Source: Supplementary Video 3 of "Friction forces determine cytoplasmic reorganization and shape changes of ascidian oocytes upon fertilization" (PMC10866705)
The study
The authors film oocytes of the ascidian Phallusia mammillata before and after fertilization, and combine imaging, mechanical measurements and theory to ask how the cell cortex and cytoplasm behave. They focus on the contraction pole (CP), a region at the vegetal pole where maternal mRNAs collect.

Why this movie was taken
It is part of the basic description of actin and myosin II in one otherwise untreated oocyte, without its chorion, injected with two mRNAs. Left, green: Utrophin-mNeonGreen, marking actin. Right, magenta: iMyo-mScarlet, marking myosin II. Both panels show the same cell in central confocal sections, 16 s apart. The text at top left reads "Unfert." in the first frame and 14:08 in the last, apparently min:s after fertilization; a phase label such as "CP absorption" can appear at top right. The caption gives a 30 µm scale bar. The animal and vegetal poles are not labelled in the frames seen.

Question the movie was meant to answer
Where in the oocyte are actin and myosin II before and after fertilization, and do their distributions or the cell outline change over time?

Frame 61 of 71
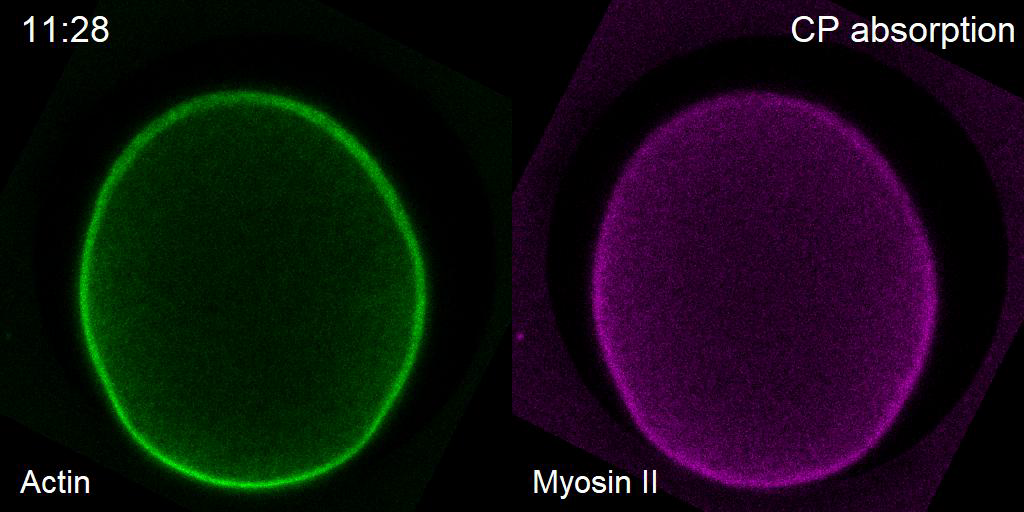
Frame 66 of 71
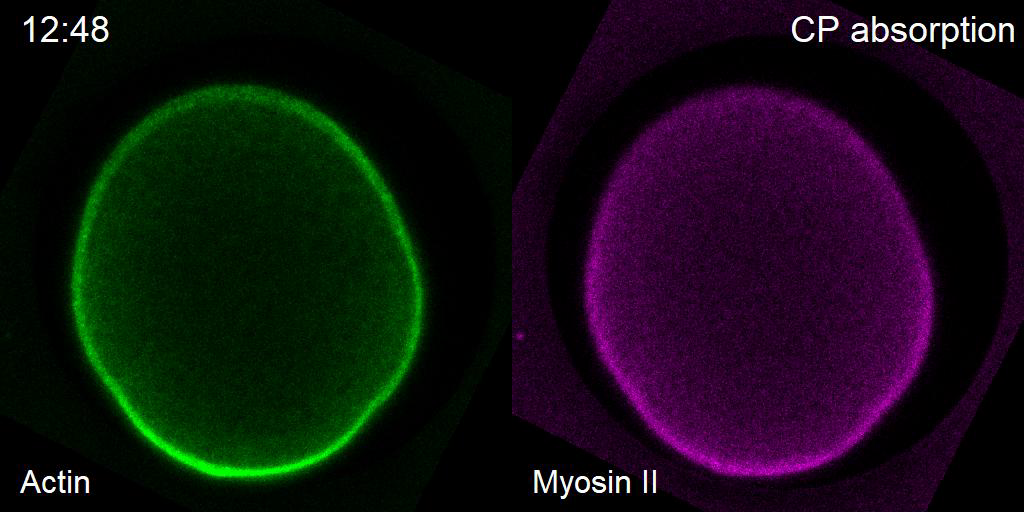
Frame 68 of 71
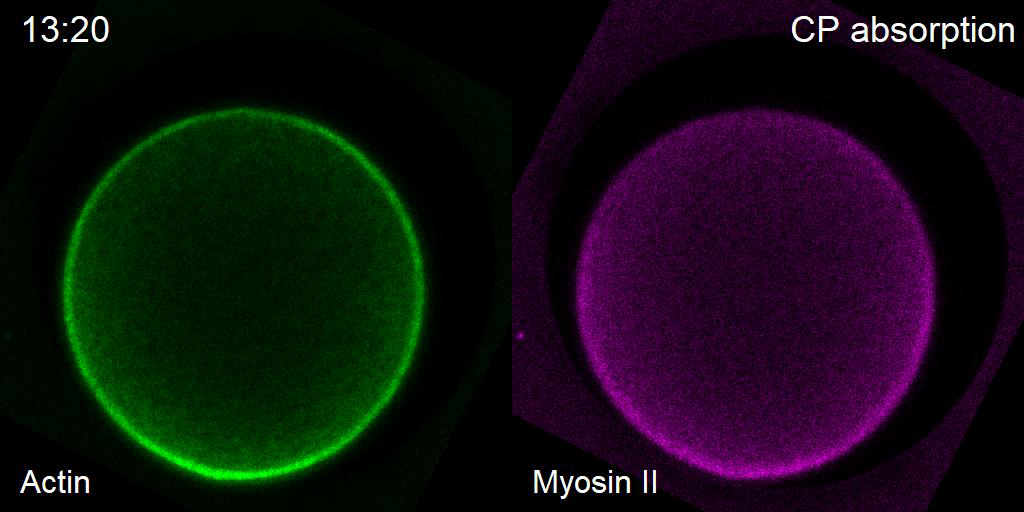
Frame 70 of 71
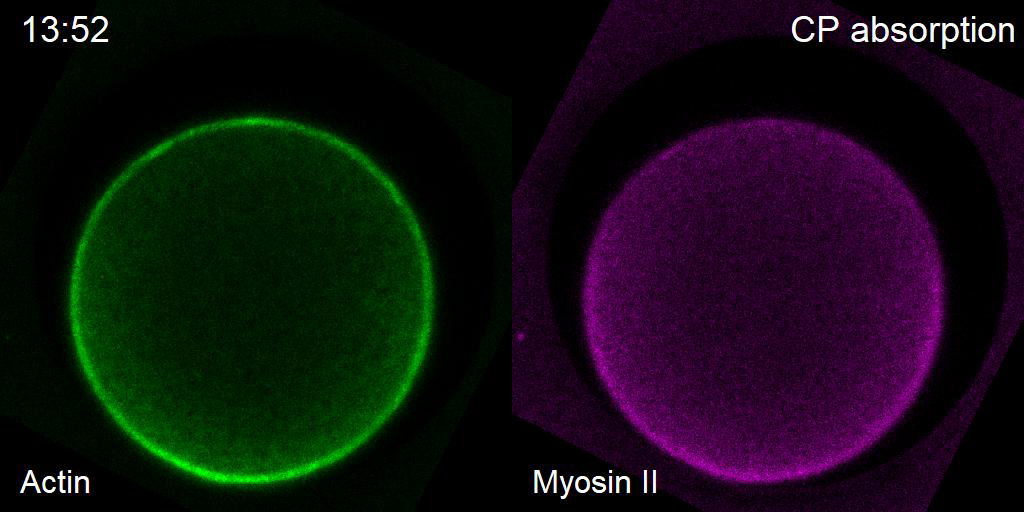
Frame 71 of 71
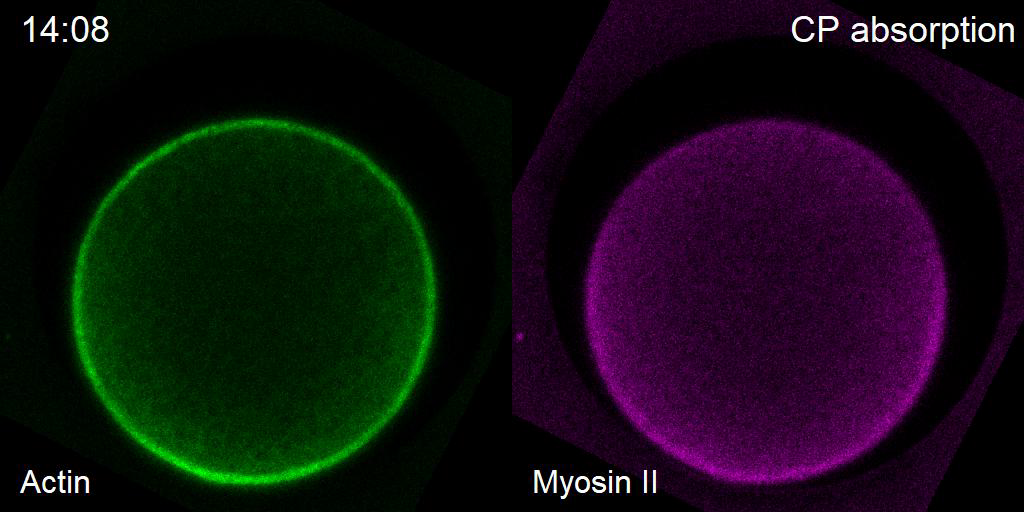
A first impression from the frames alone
A second, weaker vegetal actomyosin pulse precedes rapid rounding and raises no second contraction pole. Seen: when the egg is at its longest, Utrophin and myosin II both brighten again over the vegetal cap (by roughly a third for actin, nearly as much for myosin II, per the notes). The lower flanks become indented at the cap's edge by 12:48, and the egg is nearly round by 13:20. The order (elongation, dim animal rim, vegetal cap, shortening) repeats the first contraction, yet no cone or neck forms. Established: ascidian eggs have two series of calcium oscillations during meiosis, the later one linked to a pacemaker in the vegetal contraction pole region. Inference: the second pulse may read out the restart of such signalling. It may fail to make a pole because the subcortical layer is already compacted, or because tension is too low. This would make absorption partly an active contraction rather than simple relaxation.

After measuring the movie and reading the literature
Fertilized sea squirt egg contracts a second time
In all three sea squirt eggs filmed with an actin marker, actin at the vegetal pole brightened again 11 to 13 minutes after fertilization, and in one of them, also showing myosin, the egg went from long to nearly round at the same time.

What these movies cannot test comes first: nobody blocked myosin at 12 minutes, and no calcium or cortical tracking is shown. Whether the late pulse causes rounding, and what triggers it, stays open.

At fertilization the ascidian egg contracts and actomyosin gathers at the vegetal pole. The source paper says the bulge that follows later 'slowly retracts'. In this movie, from 12:16 to 12:48, the vegetal cap brightens again, by 36% in actin and 29% in myosin II at the rim. Integrated over the cortex the gains are 30% and 21%. The egg goes from its longest (H/W 1.18) to nearly round (1.03) in about a minute, almost as fast as in the first contraction. Brightening and shortening overlap.

The actin pulse appears in 3 of 3 eggs: this one, Video 4 at 11:12 and Video 7 at 11:12 and 13:20. Rapid rounding with it is clear in 1 of 3. Repeated late pulses appear in 1 of 3, and there a small vegetal bulge returns, so 'no second contraction pole' is not general. Three of 3 brightfield eggs without actomyosin block lengthen late and shorten, one of them slowly; the single CaMypt and LatB eggs do not. Those two never made a normal pole, so they show only that actomyosin is needed somewhere.

How material gets there is unsettled. About two thirds of the vegetal actin gain is matched by loss elsewhere. For myosin it is not: total cortical myosin rises, and much of the animal loss comes after the vegetal peak. In Video 4 the animal rim barely dims. Recruitment therefore competes with flow. For flow, the paper's actin kymograph has a vegetal-directed band near 12 minutes; against it, the myosin kymograph shows none clearly, and averaged intensities show no bump.

The calcium idea is plausible, because ascidian eggs are known to have a second meiotic calcium series, but it is untested here. A meiosis II contraction wave like those in starfish is the main rival. The first reader's reasons for a missing pole are also untested.

The nearest opened paper is the source itself, which plots a late flow band that the passages I read do not discuss. What remains new is a late vegetal actin pulse in three eggs, with myosin in one. Older ascidian calcium work, unread here, may already describe the movement. I call it a new case of a known kind.

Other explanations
1) Focus or tilt artefact. For: single sections; animal rim blurs and total signal changes. Against: same pulse in the Video 4 maximum projection, and shortening in brightfield. 5%.
2) Passive rounding concentrates the rim. Against: integrated signal rises 30% from peak elongation and fades while the egg stays round. But rounding without active pull is not excluded: 25% that the pulse is a bystander to relaxation.
3) Local recruitment at the vegetal pole with separate animal loss. For: net cortical myosin rises, a third of the actin gain is unmatched, and much animal loss follows the vegetal peak; Video 4 animal dimming is slight. Against: flow band in Fig 2c. 45% as main mode, about equal to flow.
4) Trigger is a meiosis II cell-cycle wave (falling Cdk1 releasing Rho), as in starfish. One pulse per division fits main and Video 4; two pulses in Video 7 fit less well. 30%.
5) Effect of polar body extrusion: the signal is at the opposite pole. <5%.

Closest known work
PMC10866705 (source, opened): nearest. Same actomyosin contraction at 0-3 min, and a late flow band in Fig 2c; the late pulse is not described in the passages read. What is left as new: the late vegetal pulse in 3 of 3 actin eggs, with myosin in one.
PMC5636809 (opened): starfish oocytes have surface contraction waves at entry to and exit from both meiotic divisions, via Cdk1, RhoA and myosin. Differs: species, and a band travelling vegetal to animal.
PMC8884010 (opened): Halocynthia; the actin phase is said to be complete within 5 min; no second actin pulse in the passage read.
PMC7574550 (opened): ascidian calcium release; no late contraction in the passages read.
PMC7760350 (opened): ascidian polar bodies; cites McDougall and Sardet 1995 on repetitive calcium waves in meiosis, which I did not read. From memory such work describes a second calcium series and may report surface movements: a lead, not tested.

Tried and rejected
My first version said total actin was near constant and that the change was mostly redistribution; the sector budgets in checks do not support that for myosin and only partly for actin, so it is narrowed. It also quoted 13 s.d. from the quietest window only. A mask-edge cortex measure gave negative values (halo inside mask) and was replaced by integration around the rim peak. Video 4 band measures and Video 7 height and AR are unreliable because text and polar body touch the outline. The LatB outline is imperfect and its H/W drifts 0.94-0.99. Video 1 re-lengthens slightly, 1.06 to 1.08, after 13:20. Seven literature searches returned no title or opening describing a second ascidian vegetal actin pulse; the classic calcium papers were not among the results.

